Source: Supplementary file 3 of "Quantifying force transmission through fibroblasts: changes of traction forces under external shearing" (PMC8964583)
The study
The authors apply a known sideways force to the top of an adherent cell with a calibrated glass microneedle, while measuring the forces the cell exerts on the soft gel beneath it (traction force microscopy).

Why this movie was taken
It is the phase contrast record of one shearing experiment, used to monitor the cell and the bending of the needle. The cell is a mouse embryonic fibroblast expressing mNeonGreen-zyxin, a focal adhesion marker, spread overnight on a fibronectin-coated polyacrylamide gel (about 16.5 kPa) containing fluorescent beads. Neither zyxin nor beads are shown here. The needle was inserted directly above or below the nucleus, then moved horizontally towards it at 5 µm/s. Single panel, 40x objective, 20 frames at about 0.85 per second; the printed clock runs from 0.00 to 22.23 s. Scale bar 40 µm.

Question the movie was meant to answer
How do the cell and its attachment to the gel respond over time as the needle is moved?

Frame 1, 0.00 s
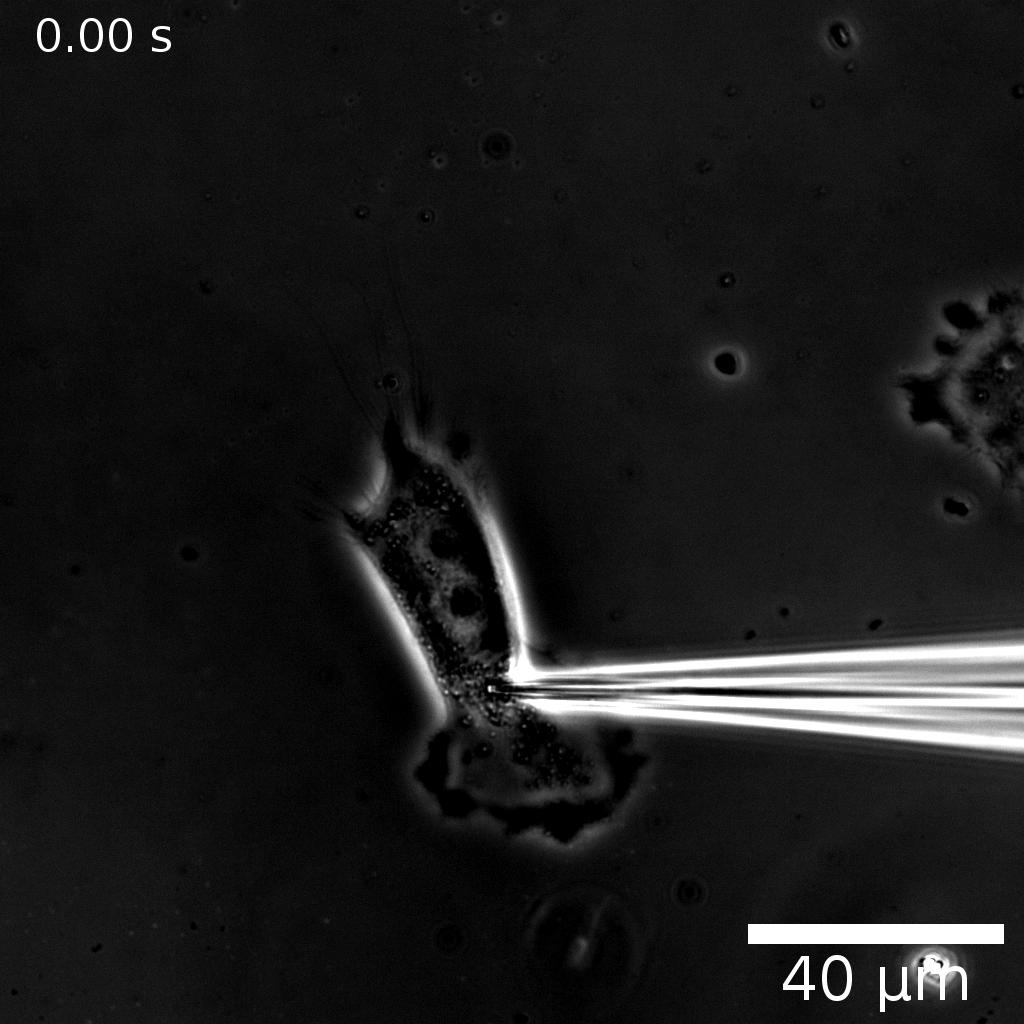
This mouse embryonic fibroblast is a contractile body held to a soft gel at a few places. Known biology of such cells: actin bundles and myosin II pull inward, focal adhesions containing integrins and zyxin pass that pull to fibronectin, and actin, intermediate filaments and linker proteins tie the nucleus into the same network. The experiment adds an outside force near the nucleus and asks whether the network stretches, flows, or carries the load to distant adhesions, and whether those hold.

At the start the cell is polarised and spread over roughly 65 µm. It has a broad, thin, ruffled lamella at one end and two tapered corners at the other, from which fine fibres trail, probably retraction fibres left as the rear withdrew. The long sides are smooth and edged by bright phase halos, marking a thick body; their taut outline suggests tension between the two ends. The nucleus, recognised by two dark nucleoli, lies in the narrow body. The needle tip sits over the neck between nucleus and lamella, so movement toward the nucleus should push the body toward the tapered rear and pull on the lamella. No deformation can be judged from a single frame, and adhesions and gel strain are invisible here.

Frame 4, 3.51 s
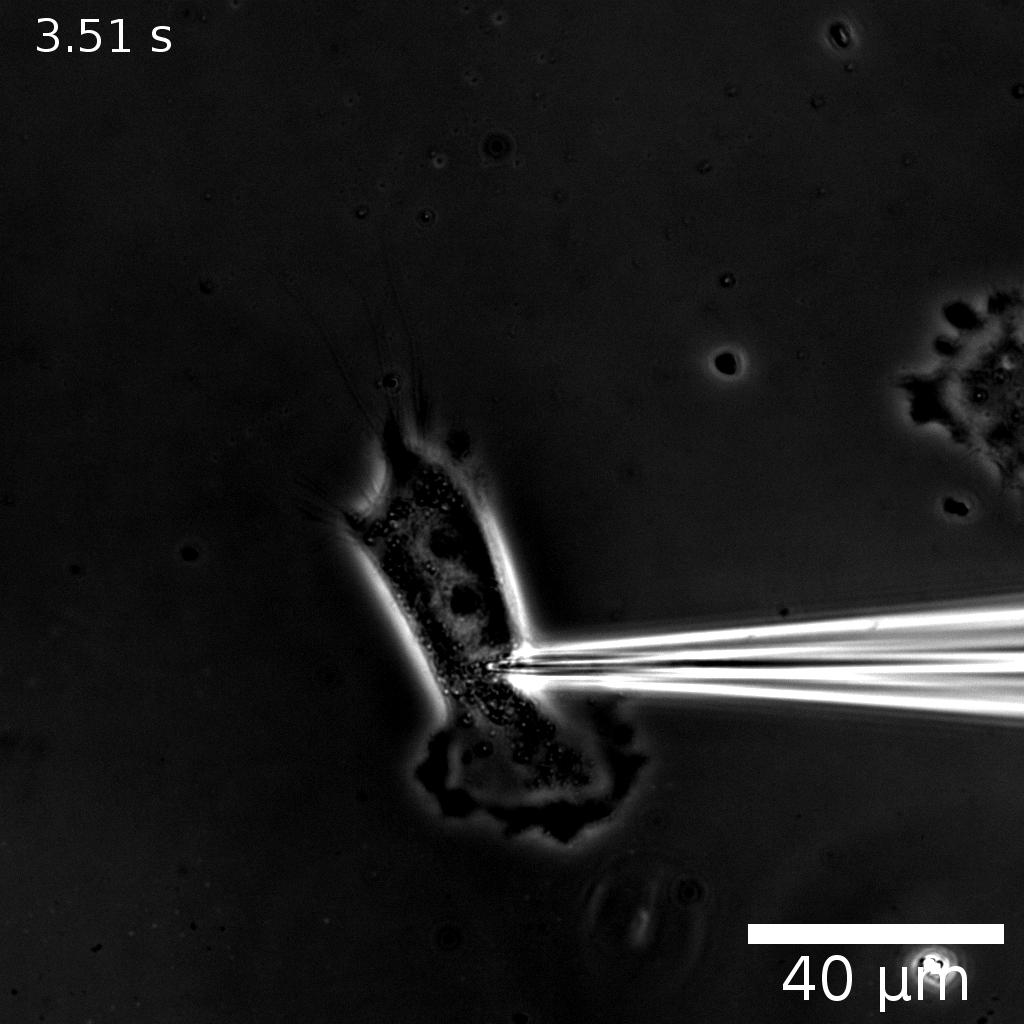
The cell is absorbing this first push locally, around the neck, while its ends stay put. The needle tip advances steadily about 3.5 µm toward the nucleus, yet both nucleoli move by only a few tenths of a micrometre, so the gap between tip and nucleus narrows by roughly a quarter. The neck cytoplasm is probably being compressed ahead of the tip and stretched behind it, with granules there now strung out toward the lamella, though the retreating needle also uncovers part of this region. The tip may instead be slipping across the upper surface.

The shaft farther out moves about 5 µm, so the tip lags and the needle is probably bending against resistance from the cell. The ruffled lamellar margin, tapered rear corners and far side of the neck keep their positions, so no detachment is visible. Within three seconds this is most likely passive viscoelastic yielding, too fast for much adhesion remodelling; small gel strains could still be present unseen.

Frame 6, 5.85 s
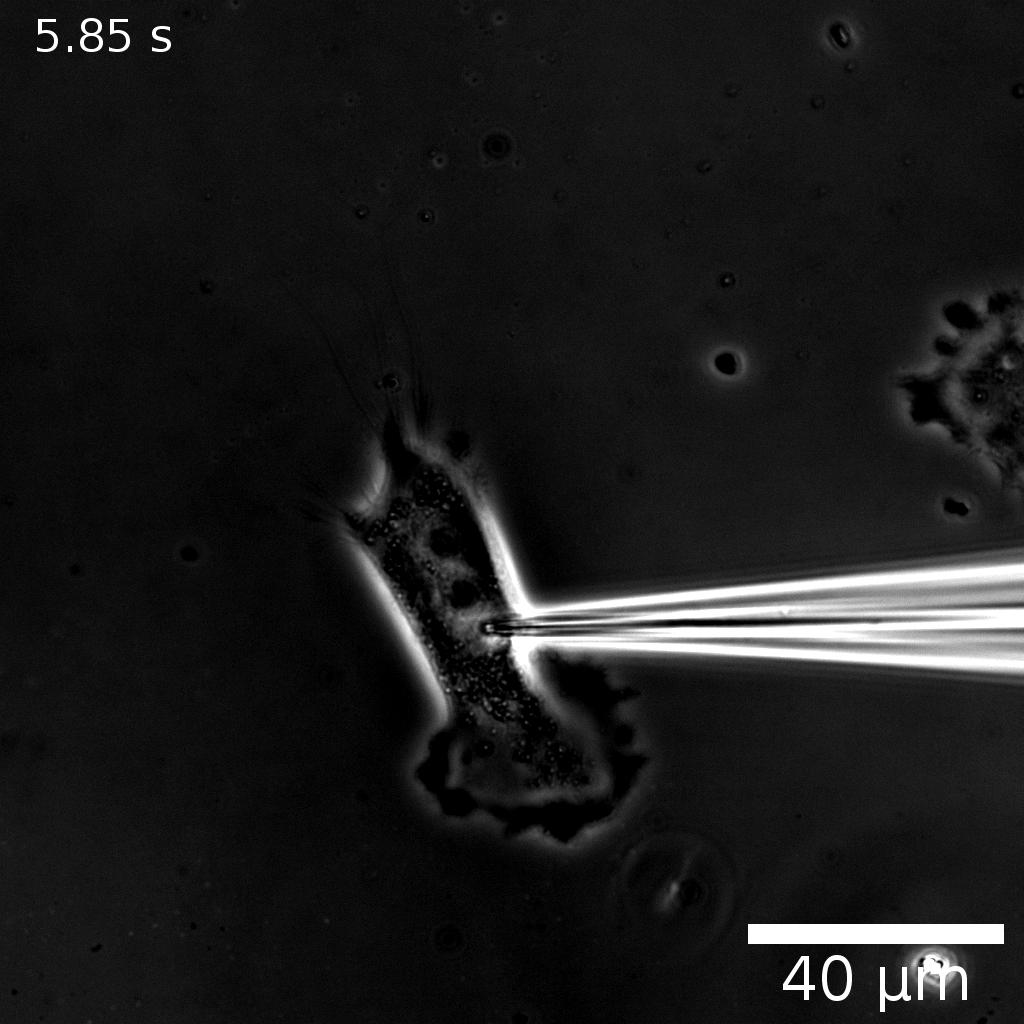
The needle now breaks briefly out of its steady push, and the nucleus begins to yield. The tip advances another 6 µm, but over 4 µm of this comes in a single step between 4.68 and 5.85 s, with the shaft jumping just as far. The tilt of the shaft, which had been changing steadily as the needle bent, almost stops changing during the step, so the load briefly stopped rising. Granules just behind the tip move only about half a micrometre. The tip therefore probably slipped over the cortex, or sheared a thin layer beneath it, rather than carrying the cytoplasm along.

The nucleolus nearest the tip moves about 1 µm toward the rear, nearly all in this step, while the far one barely shifts. Their spacing shrinks by roughly a tenth, suggesting compression of the near side of the nucleus, though tilting could also shorten it.

The neck behind the tip shows no tear. The tapered rear corners and lamellar rim stay put, so their adhesions probably hold while the material between them yields, but how much force reaches them cannot be seen here.

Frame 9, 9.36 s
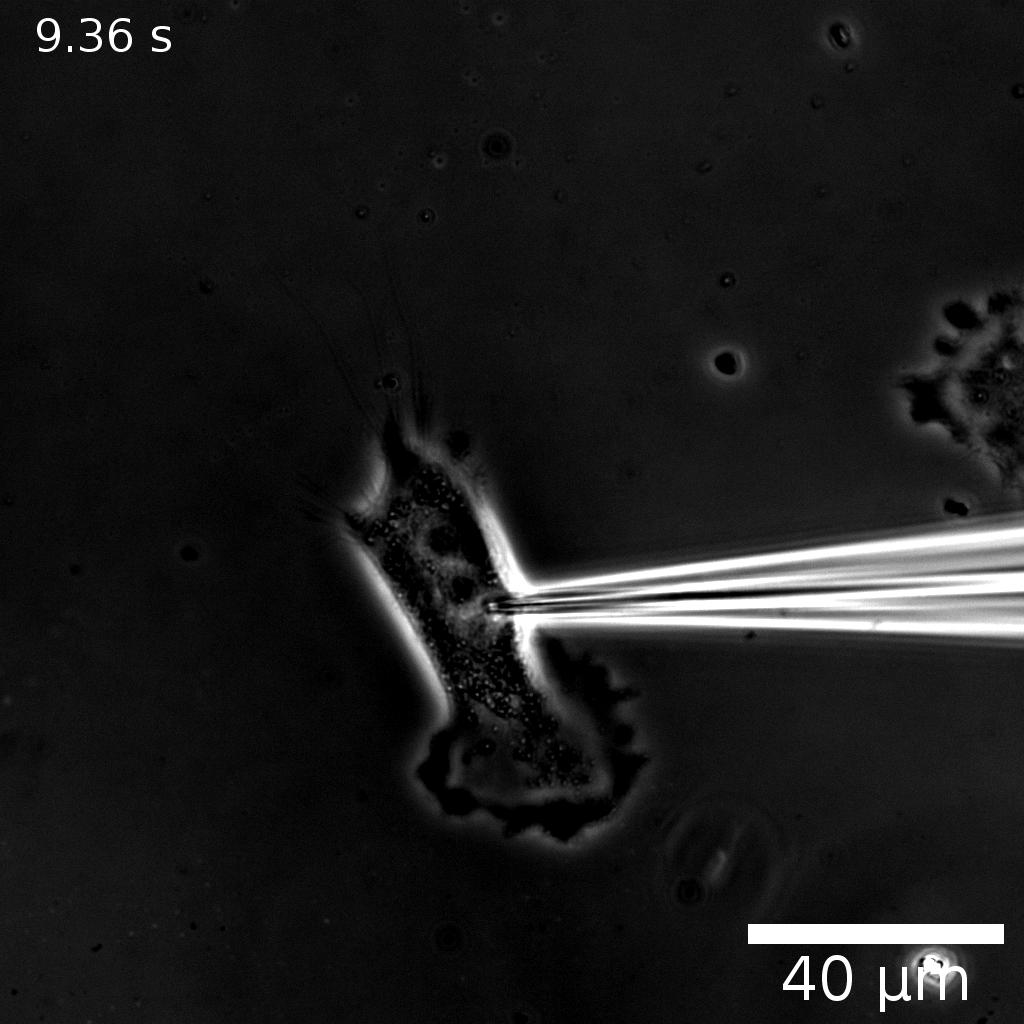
The cell has caught the needle again after its jump, and load is building once more. The tip advances only about 3.5 µm in 3.5 s, close to its pace at the start, while the shaft at the edge of the field travels about 5.5 µm and tilts steadily, so the needle is probably bending further at much the same rate as before the jump. Rotation about its mount could contribute.

The tip now grips some of the cytoplasm: granules close behind it drift more than 1 µm toward the rear, about a third of its advance. The gap from tip to the nearest nucleolus narrows to roughly half. That nucleolus moves about half to one micrometre toward the rear, and the spacing between the two hardly changes, so this interval adds no clear evidence of further nuclear compression. The nucleus may be held by its own stiffness and by actin and intermediate filaments anchoring it, while the cytoplasm on the needle side shears past.

The flank beside the needle stays continuous, and the lamellar rim and rear corners hold their positions. Any load reaching their adhesions has not visibly dislodged them.

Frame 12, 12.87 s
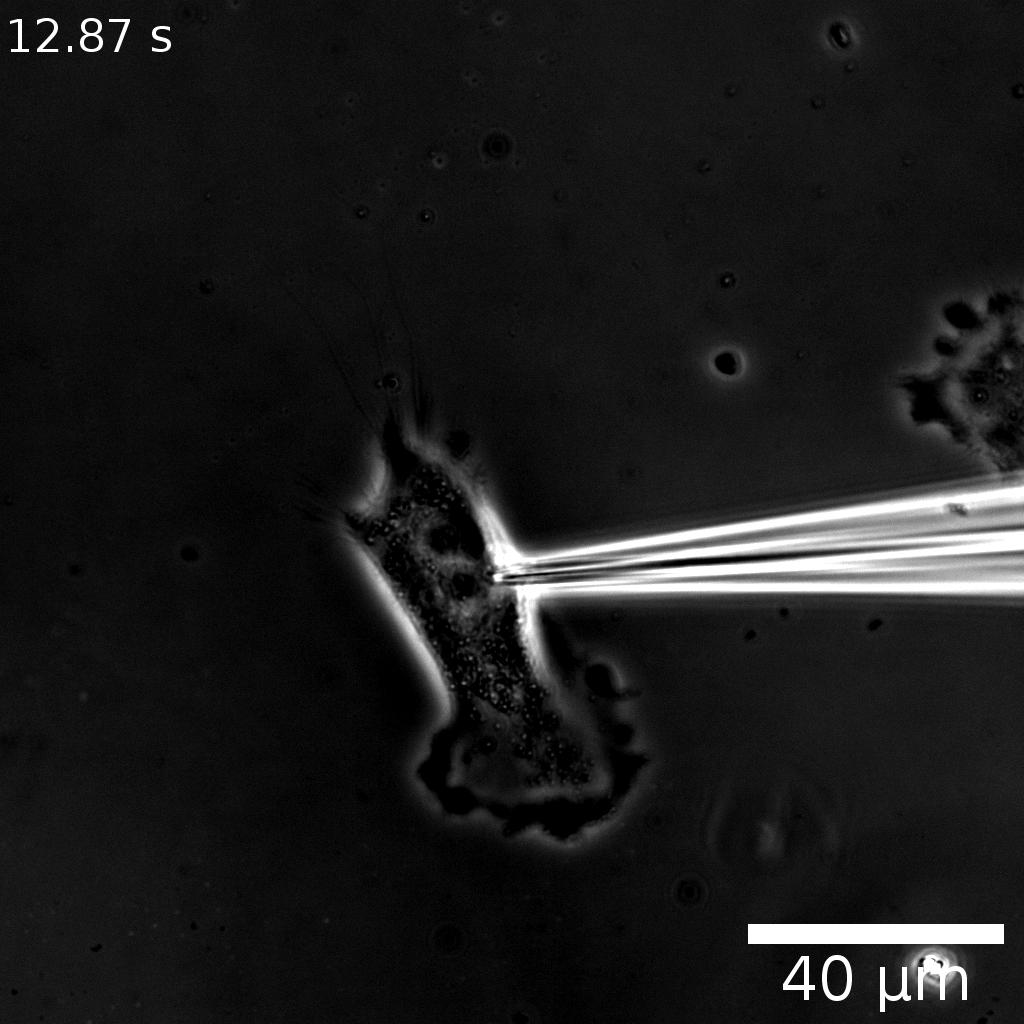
The needle tip now passes beside the nucleus, dragging cytoplasm on its own side of the cell more than the nucleus. It advances steadily by about 4.5 µm and draws level with the nearer nucleolus, which moves only about half a micrometre, while the farther one stays put. Granules behind the tip travel about 2 µm with it. Shear of the cortex and cytoplasm past an anchored nucleus therefore fits better than free slip, although some slip must remain. The shaft moves about 6.5 µm and keeps tilting, so the load is probably still rising; rotation could contribute.

The lamella shows its first clear change. Between about 10 and 12 s the margin nearest the needle draws back and gathers into a rounded, thicker fold. A short spike already present on this margin stays at the same place, which suggests a held point with the edge retracting beside it. Pull from the neck could do this, but spontaneous actin ruffling is also fast enough. The far flank bows inward by only about half a micrometre. The remaining rim and both rear corners stay in place, so no general loss of adhesion is visible.

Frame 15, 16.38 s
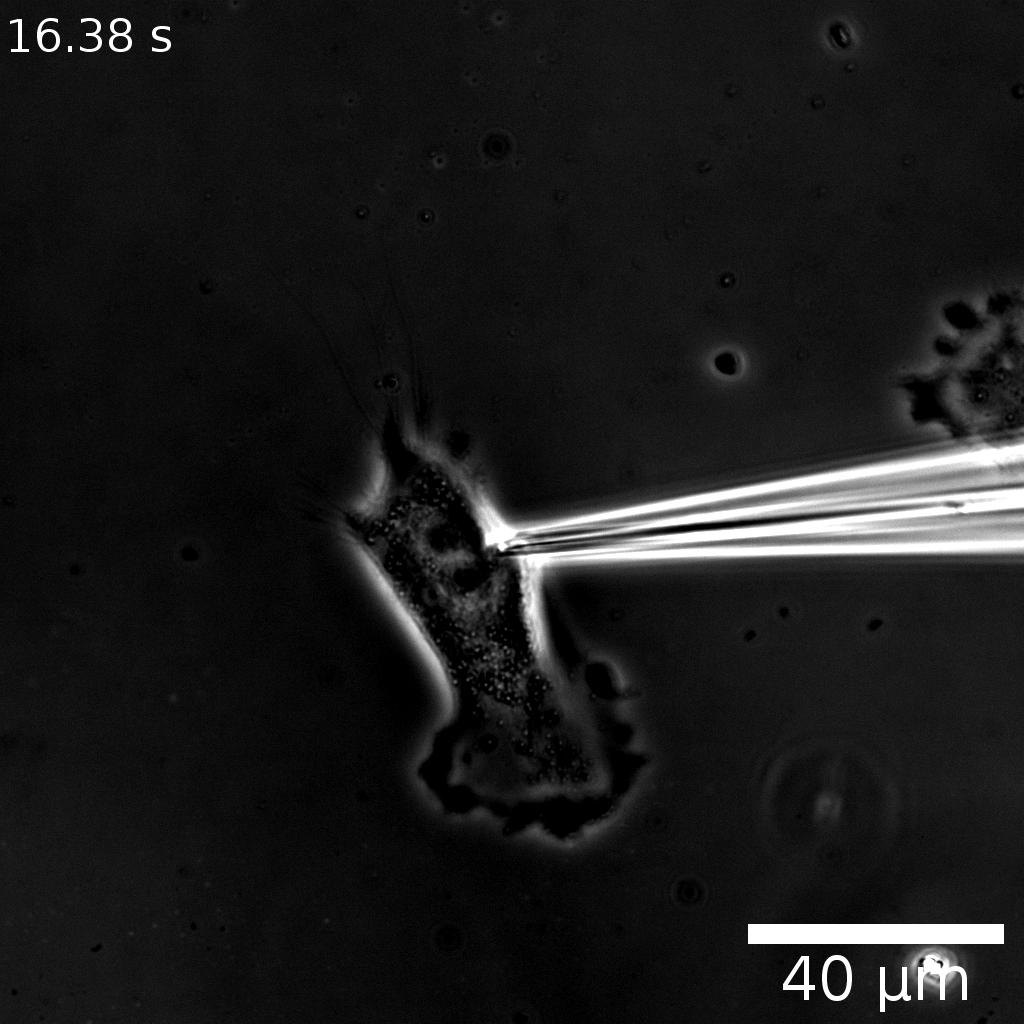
The needle continues past the nucleus, but the fibroblast does not simply let it by: the cytoplasm on the needle's side is being stretched along with the tip. The tip advances another 4.5 µm or so at a fairly even pace and now lies beside the gap between the two nucleoli, while granules behind it travel about 2.5 µm, half its advance. The nucleolus it has passed shifts about 1 µm toward the rear and slightly toward the needle, while the other hardly moves. This fits local shear around an anchored nucleus, with a weak drag on its nearer side; slight nuclear deformation or tilt could look the same.

The shaft farther out moves about 6 µm and goes on tilting at its earlier pace, so the load is probably still climbing. No sudden jump of the tip suggests that a major attachment broke. The flank behind the tip stays continuous as the needle uncovers it.

Strain is also reaching the far side of the cell, where the opposite flank bows inward by a further 0.7 µm or so. The lamellar fold and its spike persist almost unchanged, which argues against progressive retraction there. The outer rim and both rear corners stay put, so their adhesions probably hold, although gel strain is invisible here.

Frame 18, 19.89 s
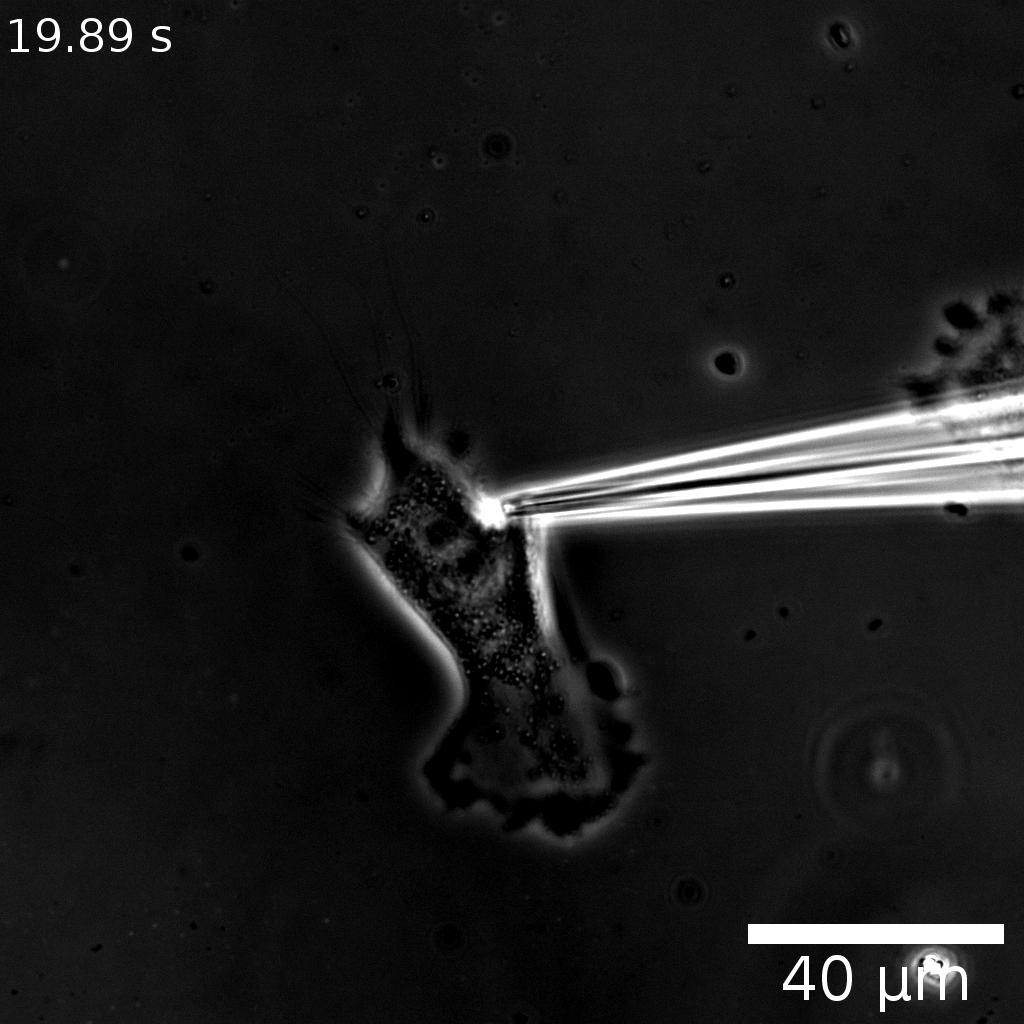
The fibroblast body is now being dragged as a connected structure, and strain that had been building slowly across it increases sharply. The tip advances between 5 and 6 µm, speeding up late, and granules behind it travel about 4.5 µm, a much larger share than before. The tip is therefore gripping cortex or cytoskeleton rather than slipping. The nucleolus it passed moves roughly 2.5 µm toward the rear, while the other shifts by less than 1 µm. Their spacing shortens by about a tenth, suggesting that the nucleus is deforming or turning.

The flank opposite the needle, which had been bowing in gradually since about 6 s, moves inward by a further 2 µm, more than half of it within the last second or so. Material across the neck and vesicles inside the lamella are drawn toward the tip as well. Tension carried by actin across the cell probably pulls this edge in; the quick final step could also mean that a small adhesion there let go, which phase contrast cannot show.

The shaft moves about 8 µm and tilts further, consistent with continued loading. The rear corners do not move detectably and most of the lamellar rim holds, so any detachment is local.

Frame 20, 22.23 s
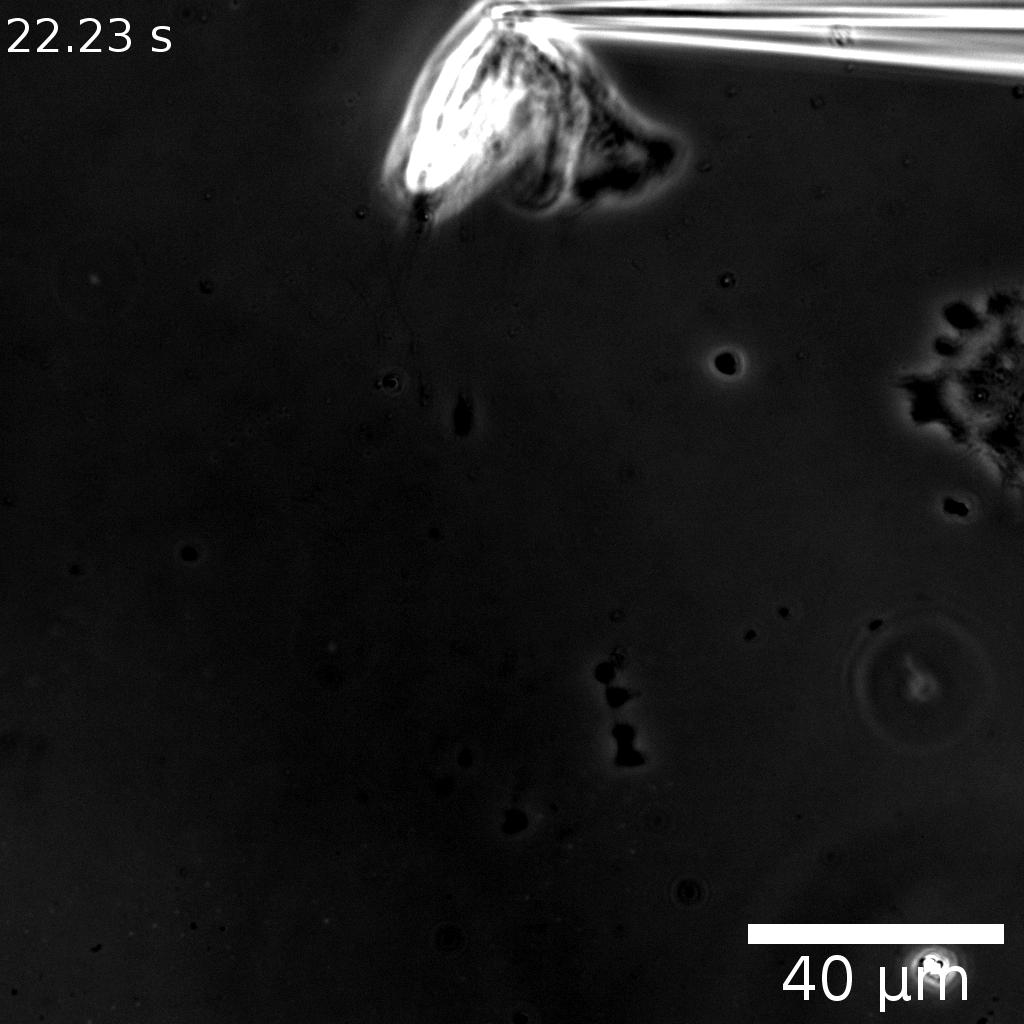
The fibroblast first yields and peels at its lamella, then loses its hold on the gel and is carried off by the needle. By 21.06 s the tip has moved another 5.5 µm, about as fast as the set 5 µm/s of the needle's base, and the shaft no longer tilts further, so the load has stopped rising. The flank opposite the needle bows in by about 4 µm more, and the nearer nucleolus is dragged 2 to 3 µm. The lamellar corner on that side draws in by roughly 3 µm, and the rim pulls back between points that stay put, leaving it scalloped. Peeling has probably begun there, while the rear corners have not moved.

By 22.23 s the whole cell is folded around the tip, about 70 µm away. The final failure takes under 1.2 s and probably cascades, each lost adhesion shifting load to its neighbours. The jump far exceeds 5 µm/s, and the shaft is back at its starting tilt, so the needle had been strongly bent and has recoiled elastically. The tip has now gone about 105 µm, close to the 110 µm expected of the base, against only some 35 µm just before release.

Dark remnants stay where the needle-side lamellar margin was, and another where a lobe of the outer rim was. These are probably torn-off cytoplasm and membrane, suggesting that some adhesions outlasted the cell body above them. A dark body that lay beside the rear from the start is stretched and shifted about 4 µm along the pull, so it is probably not a new fragment. Some retraction fibres remain on the gel. The neighbouring fibroblast stays attached.

